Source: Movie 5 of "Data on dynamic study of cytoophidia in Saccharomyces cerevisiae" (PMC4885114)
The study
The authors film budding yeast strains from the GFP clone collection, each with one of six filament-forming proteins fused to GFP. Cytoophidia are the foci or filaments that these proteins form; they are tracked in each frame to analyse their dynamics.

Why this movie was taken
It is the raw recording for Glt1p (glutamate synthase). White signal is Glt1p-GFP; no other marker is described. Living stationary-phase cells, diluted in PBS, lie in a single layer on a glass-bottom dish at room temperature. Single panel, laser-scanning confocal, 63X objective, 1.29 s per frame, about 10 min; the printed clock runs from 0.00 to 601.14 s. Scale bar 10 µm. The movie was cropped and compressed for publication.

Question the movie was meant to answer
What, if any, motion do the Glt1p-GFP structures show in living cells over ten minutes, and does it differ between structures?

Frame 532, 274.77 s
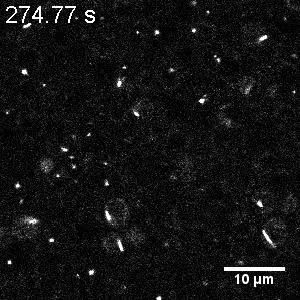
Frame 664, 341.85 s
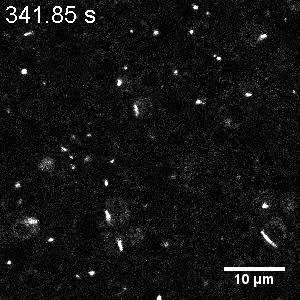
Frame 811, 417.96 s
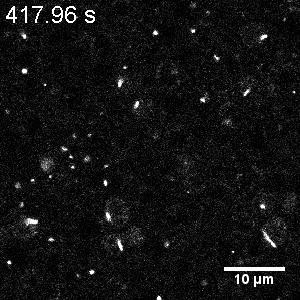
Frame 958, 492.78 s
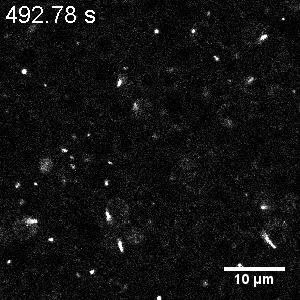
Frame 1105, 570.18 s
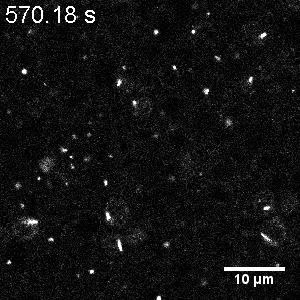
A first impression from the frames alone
A rod that swung within seconds stays compact for about five minutes, then re-extends. Seen: until about 240 s this assembly is repeatedly a rod near 2 µm that swings, vanishes and returns within seconds. From about 260 to 560 s it is a bright compact focus in essentially every sampled frame, then it extends to nearly 2 µm at 45° by 591 s. The notes read this as a rod near end-on. Inference: that reading leaves a puzzle, because a rod that reorients in seconds should not stay end-on for 300 s unless something holds it upright, for example alignment along the side wall or wedging between vacuole and cortex. The alternative is reversible folding or compaction. Either would be a switch in its rotational freedom within one cell.

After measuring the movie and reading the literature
A Glt1 rod looks like a dot for minutes
In one resting yeast cell a 1.6 µm rod of the enzyme Glt1 looked like a dot for almost five minutes and then like a rod again, most likely because it had tipped steeply out of the image plane, although no depth images exist to prove it.

Glt1, a nitrogen-metabolism enzyme, stacks into rods in resting yeast. One rod swings, becomes a dot for minutes, then is a rod again. Did it fold, or stand on end, and was it held?

There is no z-stack and no organelle marker, so neither the upright position nor a holder can be shown directly.

What is seen: the rod measures 1.5-1.75 µm until about 240 s, shortens over a minute, projects to 0.5-0.6 µm until about 550 s, and regains 1.56 µm by 590 s. The dot phase includes brief small elongations but no return to a full rod. In this field 3 of 10 elongated objects clearly become dots at some time; the others' spells last at most 83 s. In the Gcd2p movie one rod also goes short and stays so for over 550 s, without re-extending. Long short-looking spells are therefore not unique to this rod or protein; the full cycle was seen once.

What is inferred: steep tilt. A rod folded in focus should keep its signal and brighten. Instead corrected signal falls to about half and returns in full, with no rise in peak. Signal also drops in the two other rods of this movie, to about 0.65-0.77. Against tilt, signal and length do not vary together inside the dot phase, and a tilt curve fits no better than a straight line. A folded object slightly out of focus remains possible. I put tilt at about 0.7.

The proposed switch in rotational freedom is not shown. A free rotor would rarely stay upright this long, but this rod was already confined to about 60° in the plane for four minutes. Its translational range fell about threefold in the dot phase, and it left on the other side of the cell at a new angle. The dot lay inside the cell, not at the side wall.

A dark patch beside the dot, present from about 296 to 562 s, hinted at wedging by an organelle. The same search found no new patch beside the other two rods, so this stays a single coincidence, and its refilling follows the start of lengthening.

The source paper and its companion describe confined, sub-diffusive centroid motion, not orientation, in what I could read. Movies 7 and 8 are crops of this recording. Overall this is most likely ordinary projection of a slowly turning, confined rod.

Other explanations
1. FOLDING OR COMPACTION IN FOCUS, about 0.08. For: rounded shape. Against: half the signal missing, peak not raised, full recovery in about 30 s.
2. FOLDED AND SLIGHTLY OUT OF FOCUS, about 0.12. For: wider sigma, lower total, no signal-length link in the dot phase. Against: needs steady defocus for minutes (signal CV 0.15) and refocus exactly on unfolding.
3. DISASSEMBLY AND REGROWTH, about 0.05. Against: a proportional loss fits worse (rms 0.175), and half the rod would have to regrow in about 30 s.
4. CELL ROLL OR FOCUS SHIFT turning the rod, about 0.05 as sole cause. For: the lit area of this cell shrinks from 542 to 320 px and its void appears with the dot. Against: neighbours and static foci hold position; the outline centroid moves only about 2 px. Bleaching also reduces lit area.
5. CHANCE, as the reason for the long DWELL (not exclusive of tilt): a free rotor started at the pole keeps within the limit for a median 48 s at 0.001 rad²/s, P of at least 260 s = 0.006, and 0 of 4000 at 0.003. The rough estimate from the angle MSD is 0.002-0.003. But the rod was already confined: in-plane angle 108-168° for 240 s, so a free rotor is the wrong null, and a switch in rotational freedom is not shown. Crowding or slow confined rotation may suffice.
6. SIDE WALL as holder: unlikely, the dot is about 0.75 µm from the cell centre and the radius is about 2 µm.
7. ARTEFACT from repeated frames, bleaching or clipping: checked and not the cause of the length change.

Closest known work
PMC4920916 (opened by passages): nearest. Same lab, protein and protocol; Glt1p filaments are motile, mostly cortical, some fast and some slow, sub-diffusive (alpha 0.61, about 700 filaments). Left as new: projected length and signal of single rods, showing minutes-long dot spells with re-extension in one rod.
PMC11751279 (opened by passages): Glt1 complexes over hours; no orientation in passages read.
PMC6220823 (opened by passages): movement, assembly, fusion and fission of cytoophidia in HeLa cells; no end-on dwell in passages read.
PMC4811765 (opened by passages): starvation restricts motion in yeast; general reason for slow motion.
PMC6354740 (title and opening only): rocking rods on lipid membranes; physical parallel.

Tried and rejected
First box caught the lower rod, kept as neighbour; second box lost the target at its right edge after 560 s, remeasured. Control boxes misplaced, corrected. One script crashed, redone. Haze around the dot dropped as evidence because a second faint spot lies in the same cell. The 0.13 against 0.47 model comparison withdrawn after a fair one. Void coincidence tested in two other cells and not found. The void box is affected by rod glow before 300 s, so onset time is uncertain; the later refill is cleaner but rests on 12 images.

